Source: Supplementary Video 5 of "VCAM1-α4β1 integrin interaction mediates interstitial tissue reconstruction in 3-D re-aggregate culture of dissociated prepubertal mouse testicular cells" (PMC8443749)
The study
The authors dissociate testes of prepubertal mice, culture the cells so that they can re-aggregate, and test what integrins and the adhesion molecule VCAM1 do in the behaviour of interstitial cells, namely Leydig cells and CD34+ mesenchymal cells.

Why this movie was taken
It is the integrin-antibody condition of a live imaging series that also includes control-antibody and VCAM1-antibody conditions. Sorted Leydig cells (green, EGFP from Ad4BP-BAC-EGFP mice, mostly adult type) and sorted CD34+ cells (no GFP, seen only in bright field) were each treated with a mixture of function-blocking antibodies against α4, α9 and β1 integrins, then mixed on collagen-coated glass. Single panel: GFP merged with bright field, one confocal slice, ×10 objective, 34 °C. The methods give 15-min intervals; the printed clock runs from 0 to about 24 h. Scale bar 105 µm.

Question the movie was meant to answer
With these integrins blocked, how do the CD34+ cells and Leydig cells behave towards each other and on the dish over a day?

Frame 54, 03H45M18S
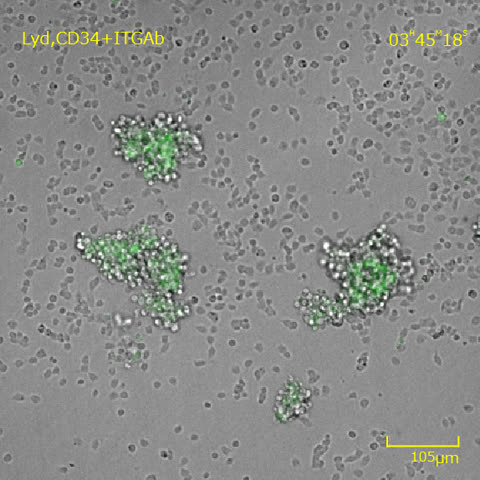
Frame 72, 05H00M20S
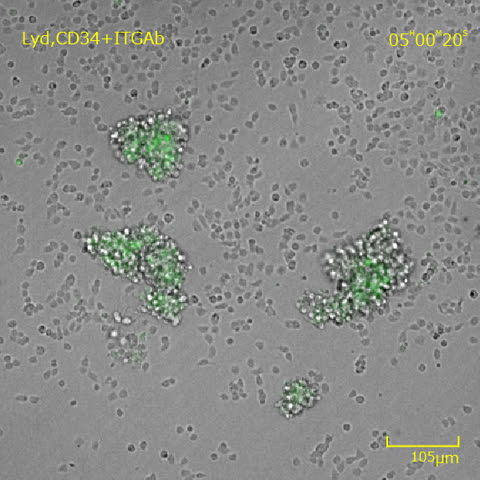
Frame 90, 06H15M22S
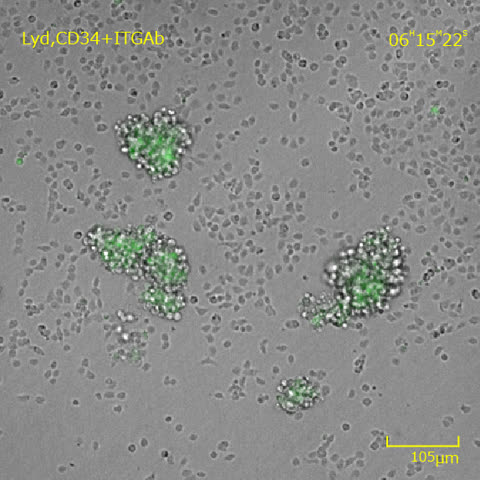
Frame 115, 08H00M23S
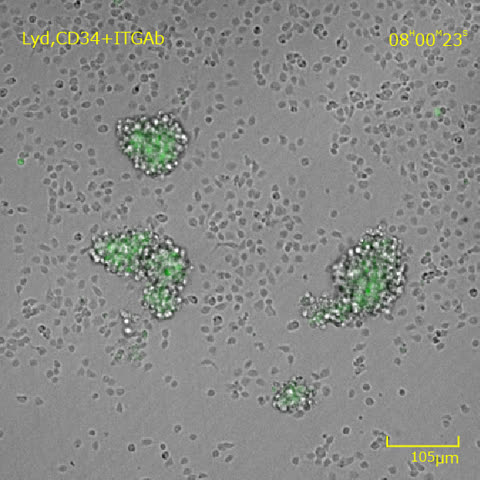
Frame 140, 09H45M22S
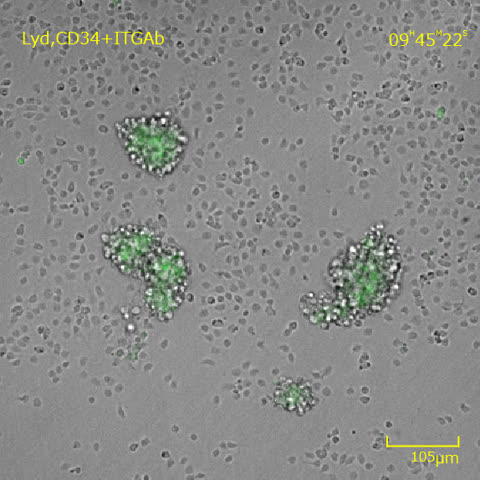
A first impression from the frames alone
Two joints in one aggregate have opposite fates: one fuses while the other necks into a lasting boundary. Seen: until about 4 h, GFP-positive cells run almost continuously through the two original lobes. A GFP-poor seam and notch are visible from about 5 h, and the two lobes become separate balls that stay joined but distinct to 24 h. In the same aggregate the small clump, separate at first, loses its constriction at about 10-12 h and forms one GFP-rich core with the middle lobe. Both joints share the same antibodies and medium, so a uniform loss of integrin adhesion cannot explain the difference. Inference: composition or mechanics of the joint may decide the outcome. GFP-poor cells occupy the persistent joint and could act as a non-adhesive or differently adhesive spacer, or contractile tension may arrest coalescence and pinch an elongated mass into balls. In other tissues, aggregates can jam or stop coalescing when cell rearrangement is slow.

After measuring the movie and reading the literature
Two joints in one cell clump fare differently
In one clump of mouse testis cells, a small piece that joined late blended completely into its neighbour, while two larger lobes that touched from the start ended as two linked balls kept apart by a layer of non-green cells; merging, lasting and splitting joints all occur in the paper's other movies, so this single case probably reflects ordinary rounding, sorting and uneven merging.

What could not be tested comes first: there is one optical slice, no CD34 label, one aggregate with both outcomes, and no film after 24 h. Cause and mechanism are therefore inferred.

Seen: the left-centre aggregate starts as two touching lobes with a small clump beneath. By 24 h the clump has blended into the middle lobe, while the other large lobe is a separate ball on a neck. I measured how far green falls on the best path between lobes. From middle lobe to clump the ratio rises from 0.04 to 0.73 at 9.75 h and about 1 from 12.4 h. Between the large lobes it falls from about 0.35 to 0.20 at 3.7 h and 0.17 at 24 h. Moving the starting points keeps this late contrast, but shows that early values for the large joint are uncertain.

The history needs correction. A GFP-poor notch separates the large lobes in frame 1, so the boundary sharpened rather than split a continuous mass. Net necking is modest while the aggregate compacts.

Other movies hold every outcome. Of seven joints picked by eye, three closed, three were still apart at the end and one split completely. Both control seams closed. Under integrin block this aggregate gave one fusion and one lasting joint. These counts exclude a complete block of fusion, but not a slowing by the antibodies.

The reader is right that uniform loss of integrin adhesion cannot by itself give two outcomes in one aggregate. The spacer idea fares worse. The joint that fused also had a GFP-poor, cell-textured layer at 2.5-3.7 h, and cleared it. A Leydig-only mass, sorted as CD34-negative, formed a dark seam too, possibly from cells losing GFP. Initial contact width does not decide: the wide contact lasted and the narrow one fused.

My reading is rounding and sorting of partly separate sub-clumps, with merging that varies by pair; the small size of the merging clump is a plausible factor (drop scaling), from one pair. Against calling the lasting joint merely unfinished, its ratio drifts down from 14 to 24 h (-0.008 per hour, p = 0.015) and core spacing does not shrink. True arrest remains open at about 30%. Pinching is weak here, although one VCAM1-antibody chain did pinch apart.

Figure 4E prints this aggregate without comment; Fig. S3 adds nothing on doublets. The nearest opened paper reports inner clusters failing to unite under ROCK inhibition. What is new is one side-by-side example.

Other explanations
1) A GFP-poor (CD34+) spacer at the joint decides fate: not supported as the decider, about 20%. The fusing joint was itself GFP-poor but filled with cell-textured material at 2.5-3.7 h (axis-minimum GFP 3.8-4.3, bright-field texture 29-63 against 5-7 on empty dish), yet it fused. A Leydig-only mass (SV1; LC gate is GFP+ CD34-negative, Fig. S2C) went from 0.93 to 0.20-0.27 with no CD34+ cells added; there the dark zone may be Leydig cells losing GFP. For it: 2 seams that last are GFP-poor, which is partly true by definition of a seam. 
2) True arrest or jamming of this pair: about 30%, favoured by the flat spacing and falling ratio; overlaps with the explanation above. 
3) Contractile pinching: about 15%. Neck shrinks only about 20-30% while the aggregate compacts from about 17800 to 11600 um2, but one VCAM1-antibody chain did pinch apart, so pinching happens in these cultures. 
4) Integrin block slows or stops fusion: a complete stop is excluded by 1 full and 1 uneven merger under the block. Partial slowing is NOT excluded: control 2 of 2 closed, integrin block 1 of 2 in this aggregate; too few. 
5) Initial contact width: against, 1 wide contact lasted and 1 narrow one fused. 
6) Cores joined out of plane: about 15%, untestable. 
7) Frame or camera artefact: rejected.

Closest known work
Nearest: PMC10403547 (opened at passages): mixed cell types sort into core and envelope, and under ROCK inhibition inner clusters generally do not unite into one core within the normal time. Same: inner domains staying apart within an outer phase. Differs: other cells and perturbation, no paired joints. 
PMC8443749 (source, opened at passages): coalescence and sorting in control; no persistent seam described. 
PMC9455925 (opened at passages): review that reuses the source's coalescence figure. 
PMC7387529 (opened at passages): fusion time proportional to radius; dense mesenchymal outer zone and matrix slow fusion. 
PMC9461702 (opened at passages): spread in fusion rate and plateau between spheroid pairs; cites a paper titled 'Activity-induced fluidization and arrested coalescence in fusion of cellular aggregates' (Ongenae 2021), which I did not read. 
PMC8596109: queried, no matching passage; abstract only. 
Left as new: only one side-by-side example in Leydig/CD34+ aggregates.

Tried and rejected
Simple axis-dip profile: agrees on outcome, noisier early (0.15-0.52 for the large joint). Core thresholding merges lobes early and again around 8 h, so only late centroids are used. Bright-field neck at the fused joint is unstable after about 13 h. My own first claim that the late ratio was flat was wrong: it falls slightly. The view that the seam arises anew at 5 h was dropped. SV1 is a projection on a brighter display with GFP loss, so its ratio is not comparable in absolute terms. Two SV4 pairs met late and do not test arrest inside one mass. The main-movie right tail is not a clean fusion by this measure (0.87 at 17.75 h, 0.63 at frame 300).

